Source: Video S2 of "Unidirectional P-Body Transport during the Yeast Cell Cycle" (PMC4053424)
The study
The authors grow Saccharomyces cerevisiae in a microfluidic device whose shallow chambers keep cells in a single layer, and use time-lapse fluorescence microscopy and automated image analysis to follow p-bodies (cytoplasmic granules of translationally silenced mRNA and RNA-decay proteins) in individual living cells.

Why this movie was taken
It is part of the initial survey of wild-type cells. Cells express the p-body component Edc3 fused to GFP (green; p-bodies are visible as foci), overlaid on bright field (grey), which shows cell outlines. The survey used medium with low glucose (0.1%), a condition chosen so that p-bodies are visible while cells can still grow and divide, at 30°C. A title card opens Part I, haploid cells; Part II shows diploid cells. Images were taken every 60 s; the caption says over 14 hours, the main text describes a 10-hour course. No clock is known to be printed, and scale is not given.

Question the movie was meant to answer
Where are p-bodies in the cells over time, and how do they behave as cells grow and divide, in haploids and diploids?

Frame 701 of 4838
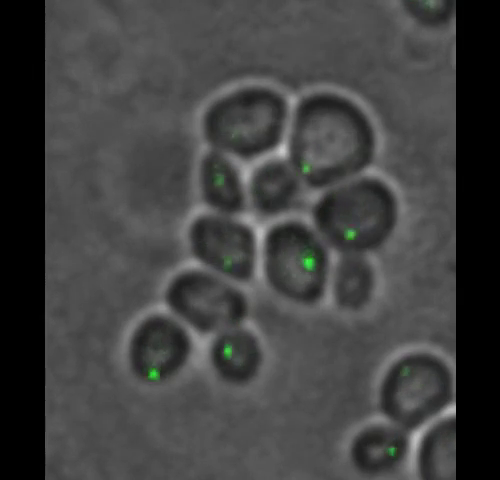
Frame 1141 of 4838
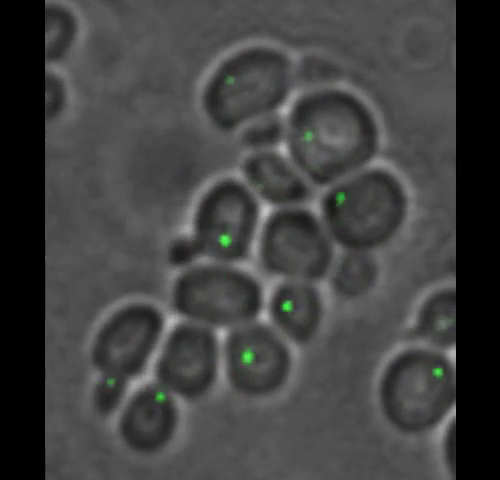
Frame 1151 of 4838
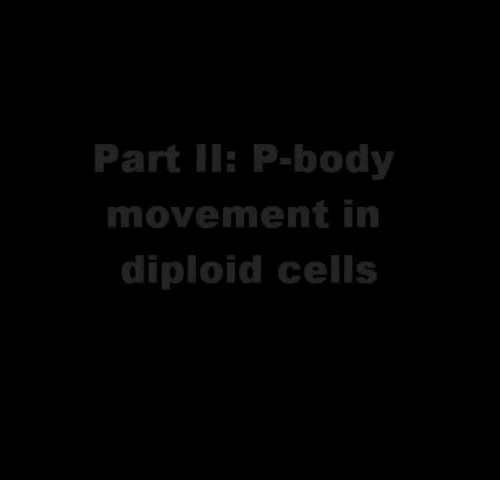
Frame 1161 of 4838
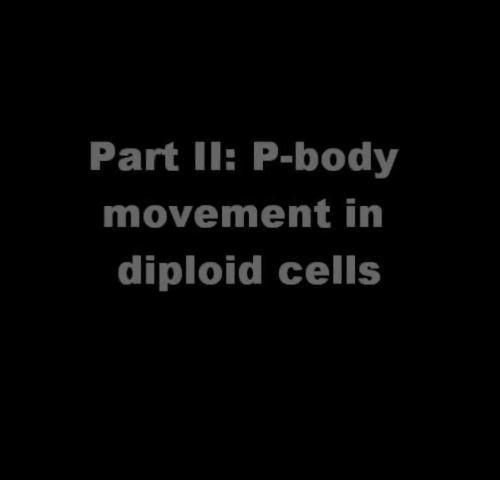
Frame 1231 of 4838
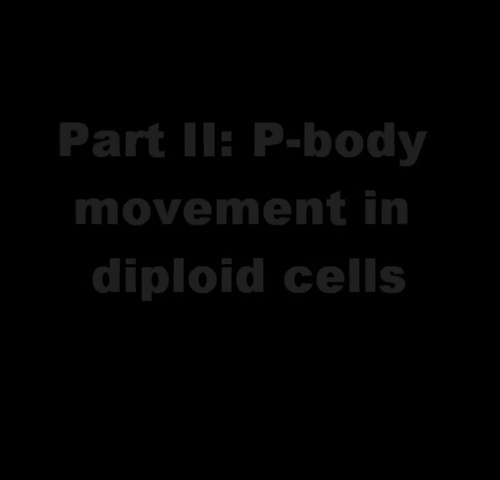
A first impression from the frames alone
The p-body is repeatedly handed whole to the new bud, leaving the mother with only diffuse Edc3. In lineage after lineage a compact focus in a mother is next seen in her tiny bud, and she keeps only grainy signal. Diploid examples are the original mother (2017-2031), first daughter (2305-2489), second daughter (2899-3040) and lower-edge cell (4699-4831). The detached haploid pair also ends with a clear focus in its bud (699). No mother unambiguously keeps the single focus while a well supplied bud grows. Chance partitioning should favour the larger mother, so the bias implies directed transport (inference). Crossings mostly fall between images, so dissolution with re-formation in the bud is not excluded.

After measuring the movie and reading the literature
Yeast mothers pass their p-body to the bud
In 9 of 17 diploid buds in this movie the mother's bright RNA granule clearly moved into the bud (2 more probably), leaving her for a while with mostly diffuse signal, which is the result the source paper announces in its title.

Granule identity across the crossing is untested here: there is one fluorescence plane, 60 s between images and no photoconversion. With that said, the pattern the reader described is real.

In the diploid part I counted 17 buds. In 9 the mother's bright p-body clearly went to the bud, in 2 it probably did, in 2 it did not, and 4 could not be scored. Because display gain changes between images, I compared mother and bud within each frame. In the original mother the focus lies at the neck at 2017 and in the bud from 2026; her maximum falls from about 150 to 21-51 while the bud holds 100-171. The right-hand cell drops from 158-175 to 54-108 as its bud reaches up to 155. The lower-edge cell sends its focus through the neck at 4807-4816.

Several things go against the reader's stronger wording. Mothers recover foci, and three mothers each hand over twice. Two buds received no maternal focus. One mother keeps a focus for about 100 file frames before passing it, and another has one beside an empty bud at 4690. A focus at or in a tiny bud at 4564-4582 is next seen in the neighbouring cell, a possible return if that cell is its mother. The first daughter's first hand-over has a dim gap. The original mother's later event is weak, and the central cell's was not decided by measurement. The haploid pair at 699 has weak foci in both cells; haploids were not counted.

Directed transport was an inference from this movie. Video S3 supports it: in the myo4 deletion both followed mothers keep bright foci while one bud stays diffuse and the other gains its own, and the she3 and she2 parts also show retention. Dissolution and re-formation remain possible for single events.

This is the headline of the source paper. Its text cites this movie for transfer in 70% of 61 cells, haploid and diploid, and reports failure in 96%, 95.4% and 81% of myo4, she3 and she2 deletion cells. Table 1 accounts for exceptions as de novo formation or no p-body. Figures 2 to 5 and S3 to S5 plot the one-way switch, mutants, reversibility, daughter size, hovering and slowed motion at budding. My 9 to 11 of 17 is in line with 70%. The finding is a sound rediscovery with nothing new left.

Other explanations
1. Dissolution in the mother and re-formation in the bud (about 6% as the main mechanism). For: dim gap in the first daughter; de novo foci occur (26% of wild type; one myo4 bud rises to 231 by 651). Against: neck passage, need for Myo4, 10 s tracks. Not excluded per event.
2. Chance diffusion (about 1%). For: one possible return. Against: small bud, strong bias, and simulated Brownian motion has high reversibility unlike wild type.
3. Focus out of plane in the mother (about 1%). For: single plane. Against: 3.8 um chamber and loss lasting many images.
4. Display scaling. Real, but cannot swap mother and bud within one frame.

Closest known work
PMC4053424 (source, opened): same movie, same observation, same inference, with counts and mutants. Differs only in that the reader's wording suggests near-universal transfer, where the paper gives 70%. Nothing is left as new. PMC7650813 (opened in passages): MFA2 mRNA and p-body protein granules move to the mating projection; different site and stage, and it cites the source. PMC12749197 (abstract only): CLB2 mRNA reaches the bud by She2/She3; an mRNA, not a p-body.

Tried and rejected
Repeated or spliced frames: no identical neighbours among kept frames; gain varies. Fixed outlines fail once a bud moves (second daughter at 3007, first daughter's bud after 3349) and cut off the central cell's bud, so these were judged by eye. My earlier statement that no return was seen is withdrawn because of 4564-4600. Haploid 699 rejected as evidence. Crowded haploid events viewed but not counted. Four searches found no independent report of p-body inheritance by the bud.

